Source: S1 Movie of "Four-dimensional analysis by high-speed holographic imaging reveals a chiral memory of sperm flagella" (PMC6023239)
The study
The authors use high-speed digital holographic microscopy to record the flagellar waveform and swimming path of mouse, bull and human sperm in three dimensions over time.

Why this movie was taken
It shows the image series behind the mouse sperm analysis. Sperm from the cauda epididymis and vas deferens of NMRI mice swim freely in HS medium (with or without BSA, not stated for this movie) in a shallow chamber at room temperature. There is no stain or fluorescent marker: grey images are holograms (666 nm laser, 20x objective) reconstructed as XY-plane projections, cropped, with brightness and contrast auto-adjusted. The mouse sperm head is asymmetric, so either its left or right 'cheek' can face down. Single panel, two segments one after the other: one sperm for about 2.6 s, then a different sperm for about 2.3 s, each recorded at 100 frames per second. The printed clock is in seconds and appears to restart for the second segment. No scale bar is visible in the frames seen.

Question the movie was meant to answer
How do the head and flagellum of a free-swimming mouse sperm move, and what happens to the head's orientation and brightness over time?

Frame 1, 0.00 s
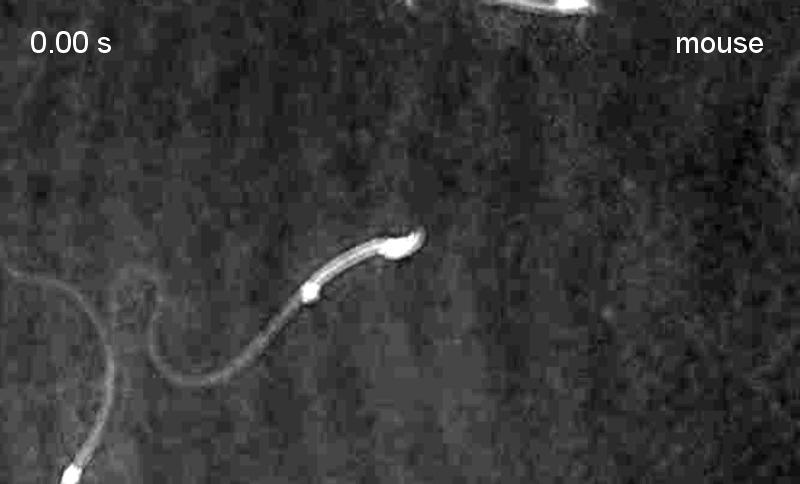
A mouse sperm is a self-propelled cell with a flat, hook-shaped head and a long flagellum. Its midpiece wraps the axoneme in mitochondria and outer dense fibres, and the thinner principal piece is stiffened by a fibrous sheath and supplied with ATP largely by glycolysis, as known from other work. Dynein motors slide the axonemal doublets, and because sliding is restrained it becomes bends that travel toward the tip and push the cell forward. The head is asymmetric, so tracking which cheek faces down can reveal whether the cell rolls as it beats.

Here the flagellum is caught mid-bend. The midpiece arcs with its concave side away from the head's hook, while the principal piece curves the opposite way before fading toward its tip, as expected of a travelling wave, though one frame cannot show propagation. Thickness and refractive index make the contrast, so the dense head and midpiece outshine the thin tail; height and tilt may also contribute. The bright swelling where the midpiece ends is probably a retained cytoplasmic droplet, common in epididymal sperm. The hook is seen in profile, so the head lies roughly flat on one cheek. Parts of neighbouring sperm enter the field.

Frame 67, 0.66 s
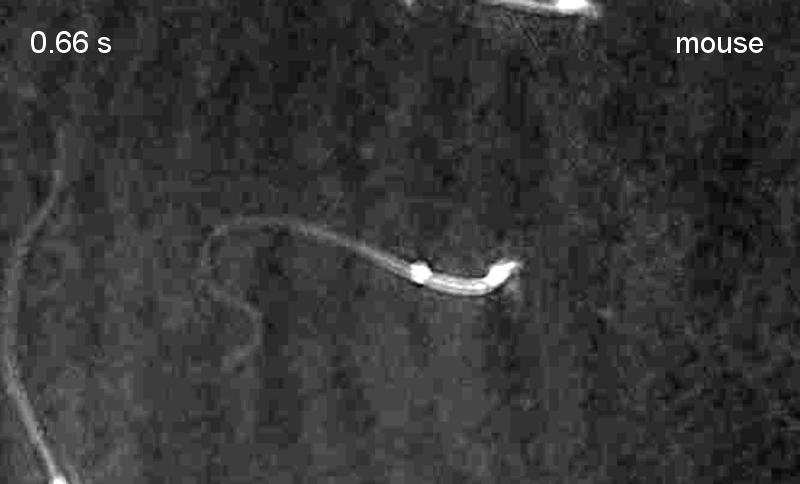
The sperm is swimming head-first with alternating flagellar bends, and its head has very probably rolled over. The droplet advances by slightly more than one midpiece length while the head swings from side to side. The projected midpiece bend reverses at about four cycles per second, peaking toward the cell's left near 0.13, 0.45 and 0.65 s and toward its right in between. Between 0.33 and 0.44 s it reverses while the hook stays on the same side, so this is more than a fixed bend viewed from another angle. Dynein activity probably switches between opposite sides of the axoneme, while the principal piece carries a countercurved bend behind.

The hook points to the cell's left until about 0.19 s, the head narrows to a rod from 0.20 to 0.31 s, and the hook points right by 0.33 s. That sequence fits a half roll through an edge-on view, exposing the other cheek. From about 0.53 to 0.61 s the head is blunt and hookless, yet a faint hook is on the right again by 0.64 s. This may be a turn that began and relapsed, as described in other mouse sperm (PMC4354980), or a pitch of the head. An out-of-plane flagellar component could supply the torque, but this projection cannot give the roll's handedness. The neighbour ahead stays in place, so drift of the medium is an unlikely cause of the advance.

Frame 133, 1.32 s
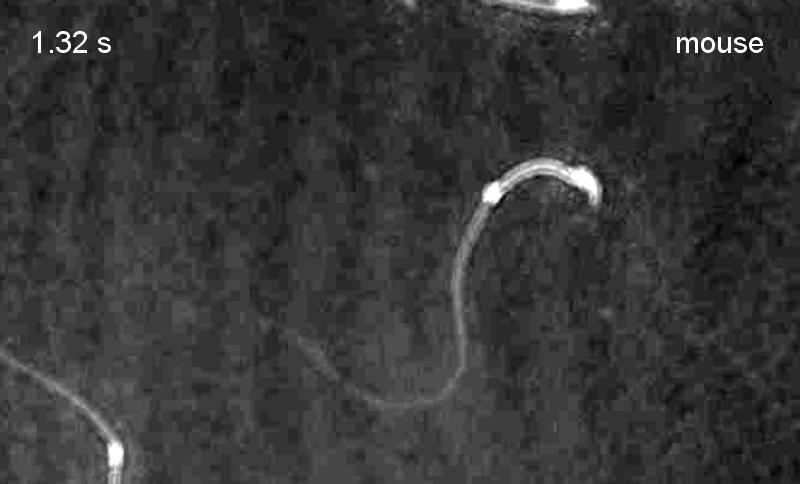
The sperm keeps swimming and its head appears to turn over twice. The hook still points faintly to the cell's right at 0.66 s, the head is a narrow rod with strong fringes at 0.70 to 0.72 s, and the hook points left from 0.75 to about 0.97 s. The head is then hookless, edge-on or tilted, from about 1.04 to 1.25 s, and by 1.28 s the hook points right. The cheeks therefore alternate, but unevenly: the first turn takes about 0.1 s and the second about 0.3 s. Repeated rolling would do this, but so would rocking back and forth, since the direction of each turn is unresolved.

The head's saturated area grows by more than half in the hookless views near 1.03 and 1.15 s, compared with the hook profile near 0.9 s, while the background stays steady. Mouse sperm heads are known to scatter most light as they change cheek (PMC4354980), though saturation hides the true intensity here.

The midpiece bends away from the hook at 0.84 s and toward it at 0.92 and, more deeply, at 1.32 s, so dyneins probably alternate across the axoneme. The midpiece lies almost straight in the edge-on views at 0.71 and 1.23 s, as if the bend plane had turned with the head. One deep bend is not evidence of hyperactivation.

The droplet advances about one midpiece length, and the path veers left as the principal piece carries large countercurves behind.

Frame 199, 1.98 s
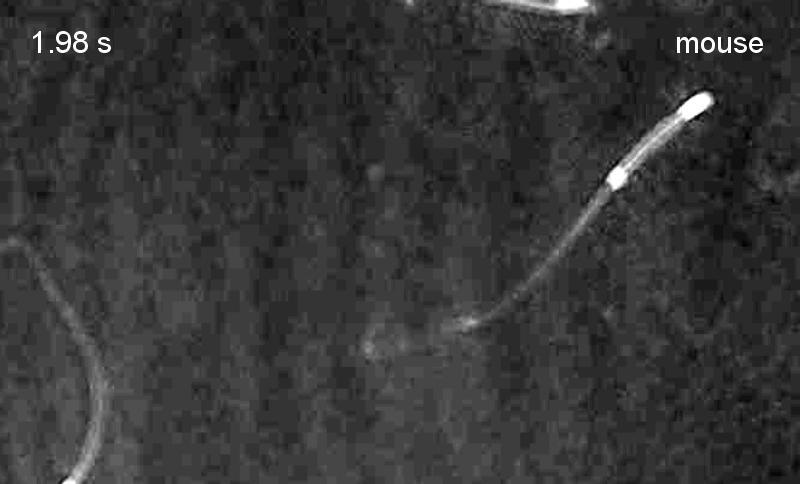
The sperm keeps beating as its head turns from one cheek to the other and then very probably starts another turn. The hook still points to the cell's right at 1.43 s, has no clear profile at 1.54 s, and points left from 1.65 to 1.87 s. By 1.98 s the head is a compact, bright rod with no visible hook, as expected edge-on.

The flagellum appears to turn with it. At 1.54 s it looks almost straight and the midpiece shortened, so its bends probably lie mostly along the viewing axis; the straightened tail at 1.98 s fits the same view. These near-edge-on views are 0.44 s apart, so a full roll would take about 0.9 s if turning is steady and one-way, but rocking is not excluded.

The midpiece bends both away from the hook (1.43, 1.65 s) and toward it (1.76 s), consistent with dyneins alternating across the axoneme. With wide swings throughout, the droplet gains about one and a third midpiece lengths.

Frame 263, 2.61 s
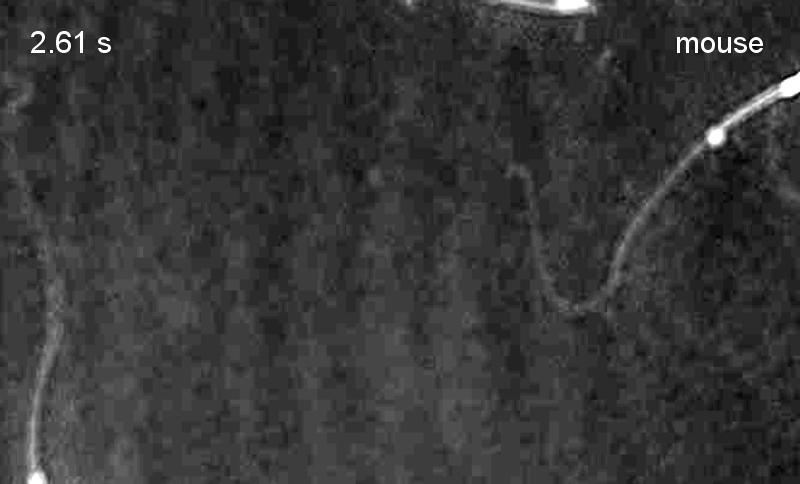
The sperm completes another turn of its head as it swims toward the edge of the field. After the edge-on view at 1.98 s, the hook points to the cell's right by 2.01 s and until about 2.18 s. The head is then blunt and the midpiece foreshortened from about 2.22 to 2.29 s, the head scatters strong fringes from 2.34 to 2.41 s, and by 2.44 s the hook points left. Right-facing profiles at 1.32 and 2.09 s are roughly 0.8 s apart, close to the earlier estimate for a full roll. Such regular alternation fits sustained rolling, but rocking still cannot be excluded from the projection. In other mouse sperm, completed rolls always appeared to go the same way round, and aborted ones fell back to the same cheek (PMC4354980).

The midpiece bends toward the hook at 2.05 s, away from it at 2.14 s, toward it again at 2.46 s and away at 2.58 s, with similar depths. The axoneme therefore bends to both sides of the head, and no lasting bias toward the hook is seen. The principal piece shows several tight bends at 2.30 s and one broad U at 2.61 s. Some tight bends are probably out-of-plane waves compressed by projection.

The droplet, still retained, advances just over one midpiece length. At 2.61 s the head is partly cut off, so its cheek cannot be assigned.

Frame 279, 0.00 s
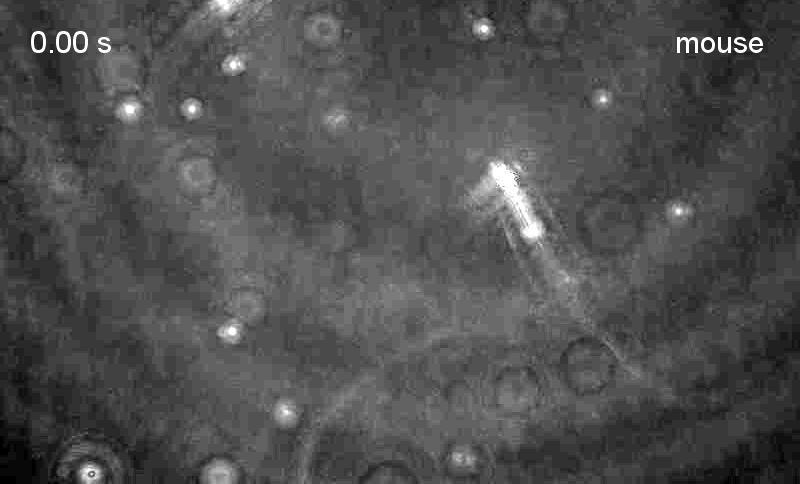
The movie now turns to a different mouse sperm. The restarted clock and changed surroundings mean that nothing here continues the first cell's roll. The second sperm is caught with its head probably edge-on or steeply tilted: the head is a compact, saturated rod with no clear hook, so its cheek cannot be assigned.

The midpiece runs almost straight back from the head to a bright swelling, probably another retained cytoplasmic droplet, and the principal piece trails faintly in nearly the same line. A straight outline need not mean a resting axoneme. As in the first cell's edge-on views, the bends may lie mostly along the viewing axis, and the short-looking midpiece with strong fringes fits a cell that is tilted or out of focus. A momentarily straight phase of the beat, or a weakly beating tail, is also possible.

One frame cannot show beating, rolling or progress. The many round particles around the cell, of unknown origin, may help separate swimming from drift.

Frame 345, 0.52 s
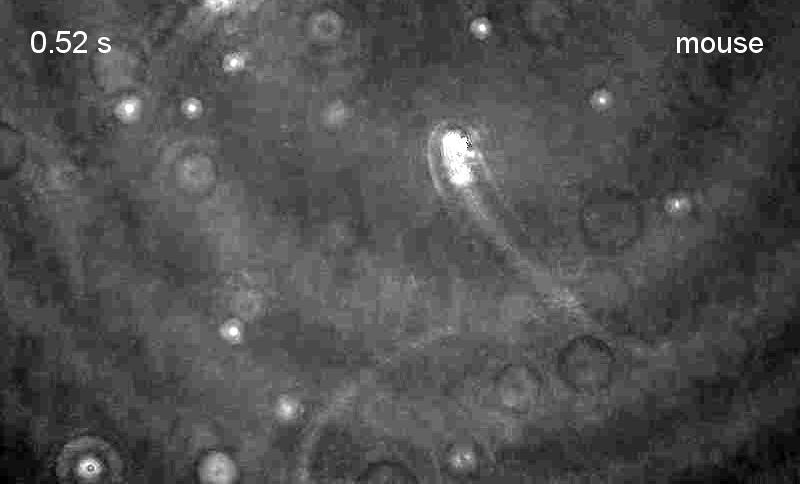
The second sperm is beating strongly and swimming head-first, so the straight tail at 0.00 s was a passing view or phase, not a weak flagellum. Its midpiece bends deeply to the cell's left at 0.08 s, is slightly curved the other way at 0.17 s, bends deeply to the right at 0.31 s, and is slightly curved to the left near 0.40 s, swinging the head widely. Dynein activity probably alternates across the axoneme. The shallow reversals do not mirror the deep bends they follow, so each deep bend may be the strong half of an asymmetric beat, and a half roll between them could change its apparent side.

The flagellum also works out of plane. From about 0.43 to 0.53 s the head and droplet draw together, and near 0.51 s they sit only about a third of their usual distance apart; because a midpiece cannot contract like that, it is probably tilted or curved along the viewing axis. A milder shortening appears near 0.21 s. The same foreshortening probably brightens the head region.

The hook is never clear enough to assign the cheek, so rolling remains unproven here. The droplet gains a little over one midpiece length while the particles barely move, which argues against drift.

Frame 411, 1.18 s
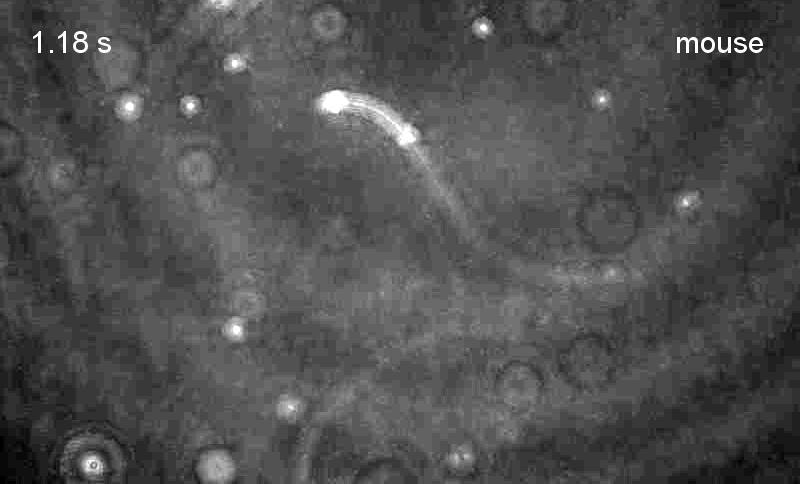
The second sperm keeps swimming head-first while its flagellum alternates between deep bends in the image plane and views where the bend probably lies along the viewing axis. The midpiece arcs strongly to the cell's left at 0.63 s, slightly right at 0.70 s, strongly right at 0.94 s, slightly left near 1.01 s, and strongly left again by 1.18 s. In between it shortens from 0.74 s to a minimum near 0.82 s, and from 1.04 s to a minimum near 1.11 s, when head and droplet almost touch.

These minima follow the one near 0.51 s at about 0.30 s intervals, strengthening the case for three-dimensional motion. The half-cycle from 0.82 s looks like a mirror image of the one before: deep bend, shallow reverse bend, foreshortening. An asymmetric beat on a cell that half-rolls once per beat would do this, and rolling in other mouse sperm is timed to the beat (PMC4354980). A slower beat in three dimensions without rolling is not excluded.

The head stays saturated without a reliable hook profile. The extra bright spots beside it near 0.85 s line up with fringes running along the midpiece and are probably diffraction, so rolling remains unproven. At 1.18 s the principal piece carries a countercurve behind the midpiece. The droplet gains somewhat less than one midpiece length, so much of the head's wide motion is sideways swing.

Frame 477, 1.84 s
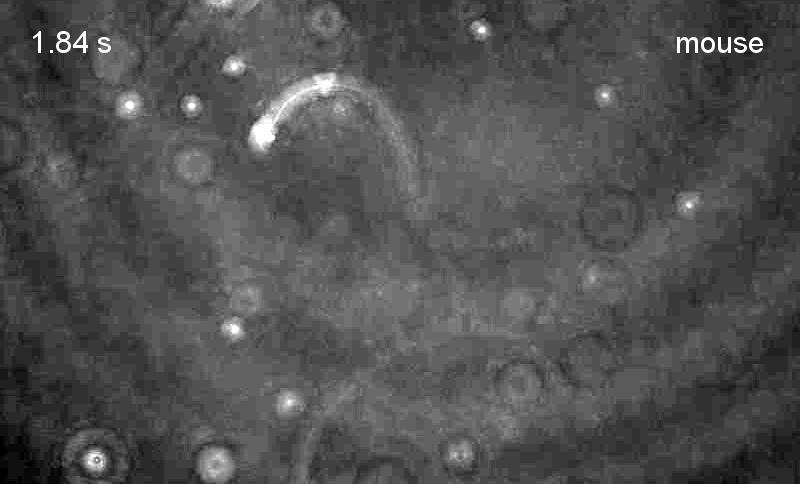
The second sperm keeps swimming as its midpiece swings between opposite deep bends, with strongly foreshortened views between them, and each bend travels down the flagellum. The midpiece curves deeply to the cell's left at 1.22 s, and that bend lies behind the droplet by 1.25 to 1.28 s and far down the principal piece by 1.37 s, as expected of sequential dynein activity from base to tip. The midpiece meanwhile curves slightly right at 1.29 s, deeply right at 1.52 s, slightly left near 1.60 s and deeply left by 1.84 s. Head and droplet sit closest at about 1.41 and 1.71 s, roughly a third of their usual distance apart, and the near principal piece looks almost straight, so midpiece and tail probably bend mostly along the viewing axis.

These minima continue the 0.30 s rhythm of 0.82 and 1.11 s, and the whole left-right pattern repeats about every 0.6 s. A rolling cell turning its bend plane edge-on twice per roll would need about 0.6 s per turn, with probably two beats in that time. A three-dimensional beat of about 1.7 cycles per second without rolling would give the same rhythm. The head region is most saturated around the foreshortened views, as expected of a tilted head, yet no hook is resolved, so rolling remains unproven.

At 1.84 s one broad C-bend spans the midpiece and near principal piece; a faint countercurve lies farther back at 1.81 s. The droplet gains somewhat more than one midpiece length.

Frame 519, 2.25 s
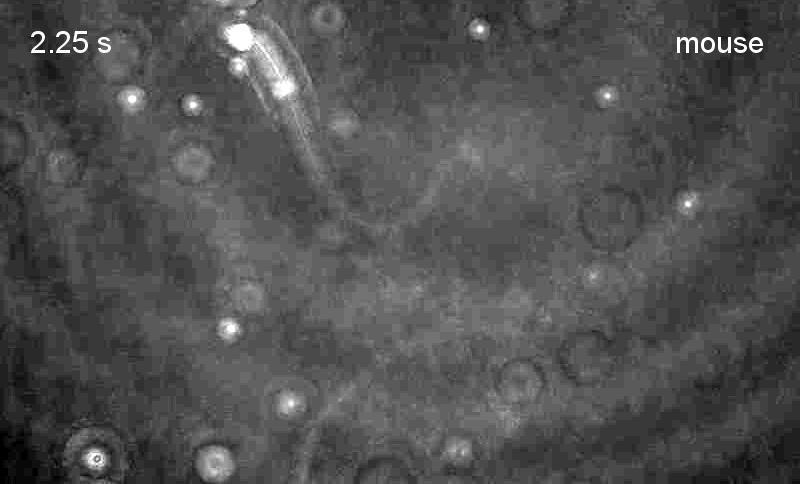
The second sperm sends another deep bend down its flagellum and swings its head toward the cell's right, again showing a wave that travels from base to tip. The C-bend at 1.84 s moves back along the principal piece by 1.91 and 1.98 s, while the head and droplet close to under half a midpiece apart, again suggesting tilt or bending along the viewing axis. An opposite bend then deepens in the midpiece at 2.12 s, lies in the principal piece behind the droplet at 2.19 s, and is farther along by 2.25 s as the midpiece straightens. Sequential dynein activity along the axoneme probably drives this base-to-tip travel.

The deepest foreshortening, near 2.01 s, comes 0.30 s after the last, so the rhythm has stayed steady. Strong fringes at 2.05 s also fit a tilted head, but without a hook profile rolling remains unproven; the spot beside the head at 2.25 s is a nearby particle. Net droplet progress is only about half a midpiece, so much of the head's displacement is turning and side-swing.

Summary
Mouse sperm swim by bending a flagellum. As known from other work, dynein-driven sliding in the axoneme becomes travelling bends, and the stiff, mitochondria-wrapped midpiece passes its swings to the head.

The first sperm swims head-first throughout, its droplet advancing nearly five midpiece lengths in 2.6 s. Its midpiece bends to both sides of the hook, at about three to four projected cycles per second. The hook points to the cell's left at 0.00 s, right from 0.33 s, left from 0.75 s, right from 1.28 s, left from about 1.6 s, right from 2.01 s and left by 2.44 s. Narrow, blunt or fringed hookless views come between. The head therefore very probably turns over repeatedly. One hookless view, at 0.53 to 0.61 s, leads back to the same cheek, perhaps a turn that relapsed.

The second sperm, with its own clock, advances about four midpiece lengths in 2.25 s among nearly stationary particles. It alternates deep bends to the left (0.08, 0.63, 1.22, 1.84 s) and right (0.31, 0.94, 1.52, 2.14 s) with foreshortened views (0.51, 0.82, 1.11, 1.41, 1.71, 2.01 s), so its flagellum probably works in three dimensions. Bends travel from base toward tip, as at 1.22 to 1.37 s and 1.84 to 2.25 s.

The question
The movie answers the question partly. Flagellar motion is clear: both cells swing the head with alternating midpiece bends, and wave travel is best seen in the second cell. In the first cell the hook changes sides six times, which shows alternating cheeks. Rolling, about one turn per 0.8 to 0.9 s, fits best, but a projection cannot exclude rocking or give handedness. In other mouse sperm, cheek changes come from rolling timed to the beat, and cells that keep one cheek down swim in circles (PMC4354980); this cell's fairly straight progress fits rolling. The second cell's hook is never resolved. In the first cell the saturated area of the head rises in the hookless views (near 0.6, 1.03 to 1.15, 1.57, 1.96 and 2.33 s), in keeping with the brightening at cheek changes reported before (PMC4354980), but true intensity is lost to saturation.

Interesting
1. Both sperm carry a swelling at the end of the midpiece, probably a retained cytoplasmic droplet (fairly sure). It could reflect incomplete maturation or affect bending and volume regulation. Membrane staining would test its identity; comparing waveforms of cells with and without it, or after an osmotic shift, would test its effect.

2. In the first sperm the midpiece and near tail often look straight when the head is edge-on (0.29, 1.23, 1.54, 1.98 s), so beat plane and head probably turn together (moderately sure). Bends toward and away from the hook are about equally deep, so no bias toward the hook is seen. Three-dimensional tracking of the hook and the midpiece bend plane would test the first point, and raising calcium, or CatSper-null sperm, would show whether calcium adds a bias.

3. The second sperm foreshortens every 0.30 s, and its left and right half-cycles look like mirror images. This could mean a half roll with each asymmetric beat, so about 0.6 s per roll, or a three-dimensional beat of about 1.7 cycles per second without rolling (unsure). Height data along the flagellum and an unsaturated view of the hook would separate these. Repeating it in viscous medium, and near or far from the chamber wall, would show what sets the rhythm.

